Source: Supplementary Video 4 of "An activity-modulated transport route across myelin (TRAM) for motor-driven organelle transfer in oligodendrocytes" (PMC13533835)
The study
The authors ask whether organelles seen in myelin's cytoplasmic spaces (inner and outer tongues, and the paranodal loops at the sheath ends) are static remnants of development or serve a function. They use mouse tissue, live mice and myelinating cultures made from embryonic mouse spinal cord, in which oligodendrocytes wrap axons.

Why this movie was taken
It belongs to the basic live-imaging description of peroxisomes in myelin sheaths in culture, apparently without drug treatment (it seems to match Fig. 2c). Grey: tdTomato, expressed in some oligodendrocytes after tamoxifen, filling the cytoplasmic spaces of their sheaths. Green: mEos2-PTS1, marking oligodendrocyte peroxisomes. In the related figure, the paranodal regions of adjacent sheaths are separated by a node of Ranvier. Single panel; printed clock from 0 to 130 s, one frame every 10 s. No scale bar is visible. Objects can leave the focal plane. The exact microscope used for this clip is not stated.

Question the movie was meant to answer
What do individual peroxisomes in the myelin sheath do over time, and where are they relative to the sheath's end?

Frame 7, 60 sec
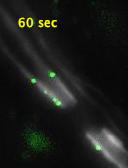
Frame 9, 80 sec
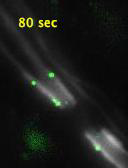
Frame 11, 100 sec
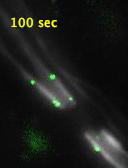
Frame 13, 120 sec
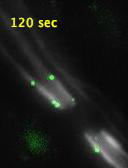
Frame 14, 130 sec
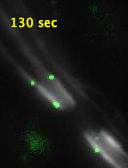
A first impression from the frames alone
One dim peroxisome may circle the axon inside a paranodal loop, with slowing that fits steady motion seen in projection. Frames show: after the pair swells at 70 s, a faint mEos2-PTS1 spot lies about midway between the walls at 80 s. It is nearer the opposite wall at 90 s, on it and brighter at 100 s, dimmer at 110-120 s, and gone at 130 s. Measured by eye relative to the pair, to cancel field drift, its sideways steps shrink (roughly 20, 15, 10, then about zero close-up pixels). Its position along the axon changes little until a small shift toward the node at 110-120 s. Established: paranodal loops spiral around the axon. Inference: mapped onto a circle as wide as the sheath, the shrinking steps from 80 s become a roughly even turning rate, and the dim-bright-dim sequence is what a path through the focal plane predicts. The late shift could be the pitch of a spiral. If one peroxisome made this trip, the loops are a circular route and not only a dead end. The numbers are rough, and several organelles could be involved.

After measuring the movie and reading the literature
Peroxisome rounds the end of a myelin sheath
In one recorded event, a small peroxisome crosses from one edge of a myelin sheath to the other at the sheath's end, probably along a loop around the axon; the paper already reports this, and five time points cannot show whether it turned steadily.

Two limits come first. Depth was not imaged, so circling cannot be tested directly, and the peroxisome's identity is lost for a moment behind a brighter pair. The steady-turning claim was tested as far as the movie allows and remains undecided.

The ends of a myelin sheath contain narrow cytoplasmic loops that wind around the axon. The first reader saw a faint peroxisome cross such an end and proposed that it circled at a steady rate, its slowing being an effect of projection.

The crossing is real: one event, five frames. After drift correction the spot lies 8.3, 12.3, 15.0, 16.5 and 16.5 pixels across the sheath from 80 to 120 s, between wall ridges at about 1.8 and 16.2 pixels. It holds its axial position until a small shift toward the node and is gone at 130 s. Earlier a dim spot runs down one edge, parks from 20 to 40 s, moves on, and would meet the pair at 70 s, when the pair brightens. That these are one organelle is inferred, since the pair's own variation is as large as the faint signal.

Steady turning is possible, not shown. A circle as wide as the wall ridges gives about 28 degrees per 10 s. A parabola, an exponential approach and a move-then-stop path fit comparably. Half a pixel in the sheath's centre changes the fit greatly, and the outer outline as radius makes the slowing genuine. Brightness does not help, because the mover doubled in brightness while parked. In Video 6, the only other comparable event among five movies opened, spots dwell near two positions at the sheath end, and one was there before the mover arrived. That speaks against steady turning as a general rule.

The biological conclusion is already the authors' own. The Fig. 2c legend has a peroxisome moving down the outer tongue and traversing the presumptive loop nearest the node before leaving focus, and this video is titled accordingly. From Videos 5 and 6 they report a peroxisome that traverses four loops and returns by the presumptive inner tongue. Both supplementary PDFs add nothing on this point in what was read; the figure images were not supplied.

What remains is one quantitative lead: in this event, loop travel was about three- to fivefold slower than the moving stretches along the sheath. It may simply be a pause, and its cause is untested. Calibrated volumetric imaging at about one second per volume, over many crossings, would decide it.

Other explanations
1. The peroxisome crosses a loop but truly slows or stalls at the far wall: about 45%. For: equally good fits, dwelling at the sheath end in Video 6, and the paper's travel "punctuated by periods of stasis". Against: needs one more parameter if the radius is the wall ridge.
2. Exchange: the mover stays in the pair and another organelle leaves: about 15%. For: the pair hides the hand-over. The pair's frame-to-frame spread is as large as the faint spot's signal. Against: pair intensity falls back to 8333 at 80 s, within its usual range.
3. Confined diffusion: about 3%. Only 0.1-0.3% of simulated confined walks reach a wall and fit the rotation as well. Step sizes were assumed, so this is a guide only.
4. Noise, drift or compression artefact: under 2%. Five frames at 47-133 grey levels, drift-corrected.
(1 is a version of the loop crossing, so it overlaps the best explanation.)
The dim-bright-dim sequence is weak evidence for a circle. The earlier mover doubled in amplitude (72 to 143) while parked, and the peak at 100 s, before the wall, needs an off-centre focal plane.

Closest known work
PMC13533835 (opened; source paper): same event and same reading, in the Fig. 2c legend and Video 4 title; the longer route is claimed from Videos 5 and 6. Left as new: only a numerical turning estimate, which is undecided.
PMC9548592 (opened, passages): circuit model in which a paranodal channel filled with cytoplasm links inner and outer tongues. Same anatomy; electrical simulation, no organelle movement in the passages read.
PMC7787684 (not opened, abstract): oligodendrocyte exosomes support axons; no loop transport in its abstract.
PMC8897471 (not opened, abstract): myelin renewal at the inner tongue; no organelle tracking in its abstract.

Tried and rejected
Constant sideways speed: rejected. Field drift: removed using the neighbouring sheath. Repeated frames: none. Confined random walk: unlikely. Brightness as a depth gauge: rejected, since the parked mover doubles in brightness. Pair photometry as proof of identity: inconclusive, its spread being as large as the faint spot's signal. Turning rate from Video 6: not obtained; brightest-spot tracking jumped between objects and multi-spot detection found a resident spot and dwelling instead. Fig. 2 image: refused twice.

